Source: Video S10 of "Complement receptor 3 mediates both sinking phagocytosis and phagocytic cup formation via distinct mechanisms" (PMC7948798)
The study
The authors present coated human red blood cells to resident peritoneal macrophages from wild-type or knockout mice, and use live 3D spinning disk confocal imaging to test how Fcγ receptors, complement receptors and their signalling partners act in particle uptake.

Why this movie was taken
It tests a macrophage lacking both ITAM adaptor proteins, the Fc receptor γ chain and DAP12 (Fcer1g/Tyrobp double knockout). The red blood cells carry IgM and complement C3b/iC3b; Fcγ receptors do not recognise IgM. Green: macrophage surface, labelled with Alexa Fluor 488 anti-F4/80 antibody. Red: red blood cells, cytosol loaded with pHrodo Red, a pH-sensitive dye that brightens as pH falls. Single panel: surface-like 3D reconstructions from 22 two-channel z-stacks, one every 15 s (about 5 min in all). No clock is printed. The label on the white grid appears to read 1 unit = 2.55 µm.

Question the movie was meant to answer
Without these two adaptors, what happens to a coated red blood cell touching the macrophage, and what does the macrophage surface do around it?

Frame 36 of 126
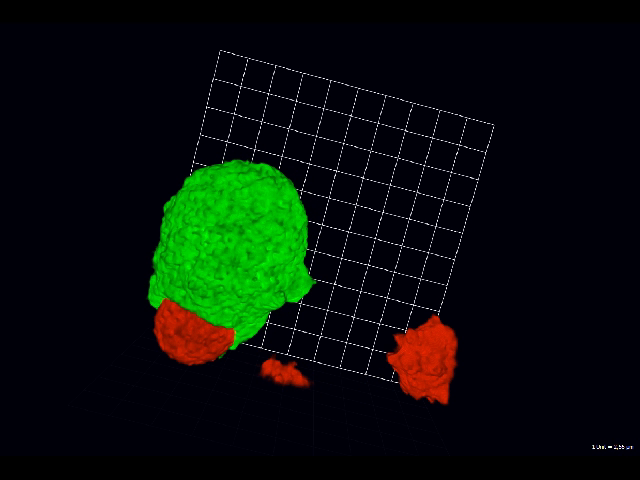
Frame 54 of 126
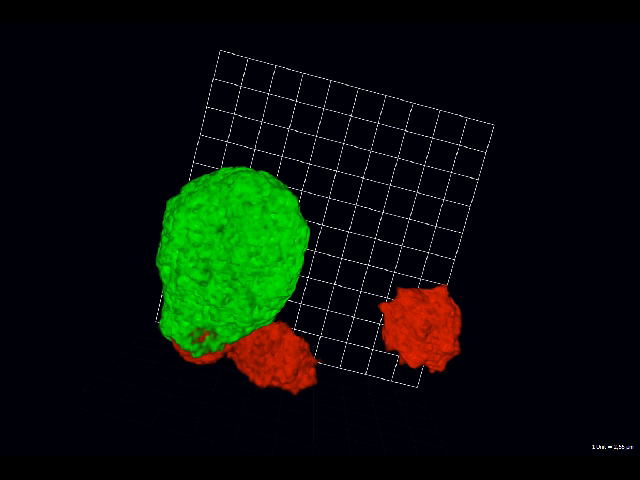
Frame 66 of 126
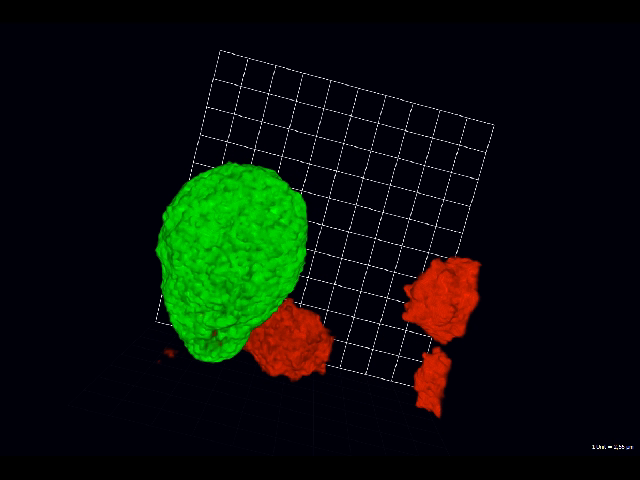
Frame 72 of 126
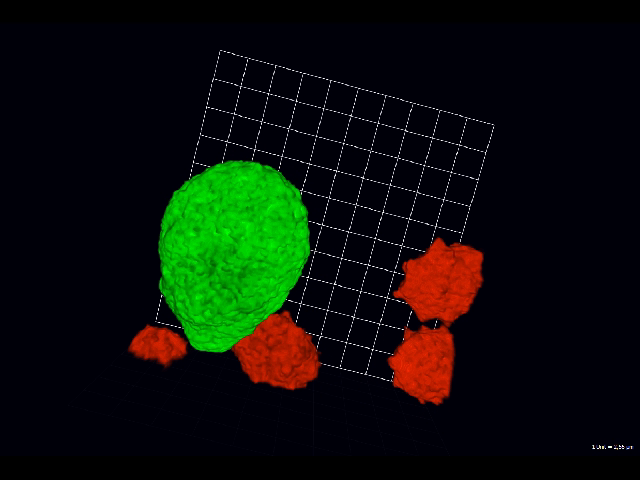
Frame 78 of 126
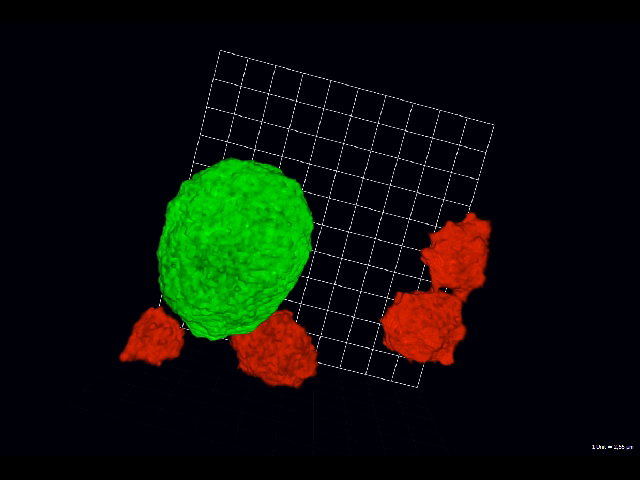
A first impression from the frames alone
A protruding cup covers the complement-coated prey, and the prey-containing end is drawn in only afterwards. Seen: between frames 36 and 54 the F4/80-labelled edge sweeps about 3 µm across the prey while the prey's outer end barely moves. The bulge then retreats by roughly 2 µm between frames 66 and 90, starting about when the last visible prey disappears. The rear of the macrophage shifts only about 0.5 µm, so most of the retreat is not whole-cell drift. Known: complement-coated prey are classically described as sinking in, and β2 integrins can use FcRγ and DAP12 to recruit Syk. Inference: without these adaptors, cup extension persists by another route, and closure may trigger a switch from protrusion to contraction or restored cortical tension.

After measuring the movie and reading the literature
Prey is covered and drawn in together
A macrophage lacking two signalling adaptors seems to cover a red blood cell first and pull it in afterwards, but measured from the macrophage's own rear the cell-plus-prey unit was already shortening about a minute before the prey disappeared from view.

The proposed switch from covering to pulling came out against in this movie's own macrophage frame, and only 2 of 6 events (S13 and S14) show a step at coverage. The actin, myosin and tension tests that the mechanism needs cannot be run here.

The image-frame observation is real. A macrophage without FcRγ and DAP12 sends its green rim 3.2 µm along a complement-coated red cell between 90 and 135 s, while the prey's outer end moves 0.7 µm inward. The bulge peaks at 150 s, when only red specks remain. From frame 66 to 90 it retreats 1.5-2.1 µm, with a rear shift of 0.5 µm.

Measured from the macrophage's rear, the order blurs. During coverage the rear moves toward the prey, so the tip comes inward by 1.35 µm as the rim advances 2.5 µm. Rear-to-tip length falls at about 1.8 µm/min before the prey vanishes and 1.6 after. Earlier, from 0 to 90 s, the tip moved outward by 2.6 µm. Figure 7 sections this same cell at 135 s: the prey is a wedge, broad face deep inside and tip partly uncovered. The movie shows less red at that nominal time, so closure time depends on view or threshold.

Sister movies are mixed. Relative to the rear, the inner prey face advances beneath a nearly static tip in S11, S12 and S14, but not in S13, where most apparent sinking is whole-cell movement. S13 and S14, single Tyrobp knockouts, do shorten by 2-3 µm from about the moment of tip coverage. S11's tip withdraws while exposed, S12 does not speed up on enclosure, and the wild-type cup in S3 stays out. None of the three double-knockout events supports a switch.

The best account is that enfolding and inward movement overlap while the stretched macrophage and squeezed prey round up. The overlap is seen; the mechanical cause is inferred. Active contraction, and whether Src-family or other signals drive the remaining protrusion, are untested.

The authors already call this event a combination of sinking and protrusive activity, describe phagosomes rounding after passage and suggest Src-family kinases. In neutrophils, outward push followed by rounding and inward movement is established. What remains new is the timing, from one cell in projection: a largely ordinary case. Tracking inner face, tip and rear in many original stacks would settle whether the two step-like events are a class.

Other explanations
1. First reader's strict order: protrusive cup over a stationary prey, drawn in only after (about 10%). For: image-frame tracks, S10; S13 tip and inner face nearly fixed to the rear during coverage. Against: S10 macrophage frame (-1.35 µm during coverage), wedge section, S11, S12, S14 inner faces.
2. Closure triggers an active contraction (about 8%). For: S13, S14 timing. Against: S10 no change of rate; S11 tip retreats (11.45 to 9.86 µm, frames 183-201) while still uncovered; S12 no speed-up after enclosure (rear-to-tip -1.9 µm in the 4 min before, -1.3 µm in the 4.75 min after); S3 bulge moves outward, not inward. No reporter.
3. Tilt in depth or a display threshold (about 10%). For: figure and movie disagree on exposed red at 135 s. Against: silhouette and long axis shorten, which threshold alone would not give.
4. Whole-cell drift or the second red cell (under 5%) for frames 66-90: rear shifts only 0.5 µm and the second cell does not follow the bulge. Drift does matter earlier and after 240 s.

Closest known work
Nearest opened: PMC7948798, the source: same cell, same mixed mode; what is left is only the tracked overlap and timing. PMC3029235 (passages opened): neutrophils push zymosan outward about 1 µm, then draw it in by cortical tension and round up, without evidence of a significant myosin pull. Same: outward then inward motion, rounding. Differs: neutrophil, rigid bead, no complement-receptor adaptor knockout. PMC8191298 (commentary, opened): sinking, ruffles and cups, spherical phagosomes; no order. PMC8585483 (passages opened): Arp2/3 and myosin-II in closure on IgG targets; different receptor. PMC7291270, PMC7744523: not opened, search entries only.

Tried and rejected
Needed and not possible here: inner prey face over time in S10 (opaque rendering; no raw stacks), many cells, actin/myosin/tension readouts. Needed and came out against: change of rate at closure in the macrophage frame of S10 (none clear). Circle fit for prey centre rejected: fitted radius fell 46 to 36 px, so the prey is not a rigid sphere. My earlier use of S13 as evidence of sinking during coverage is withdrawn: most of that shift is whole-cell movement. WT S3: bulge centroid x 195 to 190 px, outward after closure. S11 and S14 rows with prey area jumping to 47-61 µm² are merges with neighbours and were ignored. S11-S14 are single sections, so out-of-plane movement is not excluded. Searches 27 and 39 found no closure-triggered step for complement receptors; weak evidence.

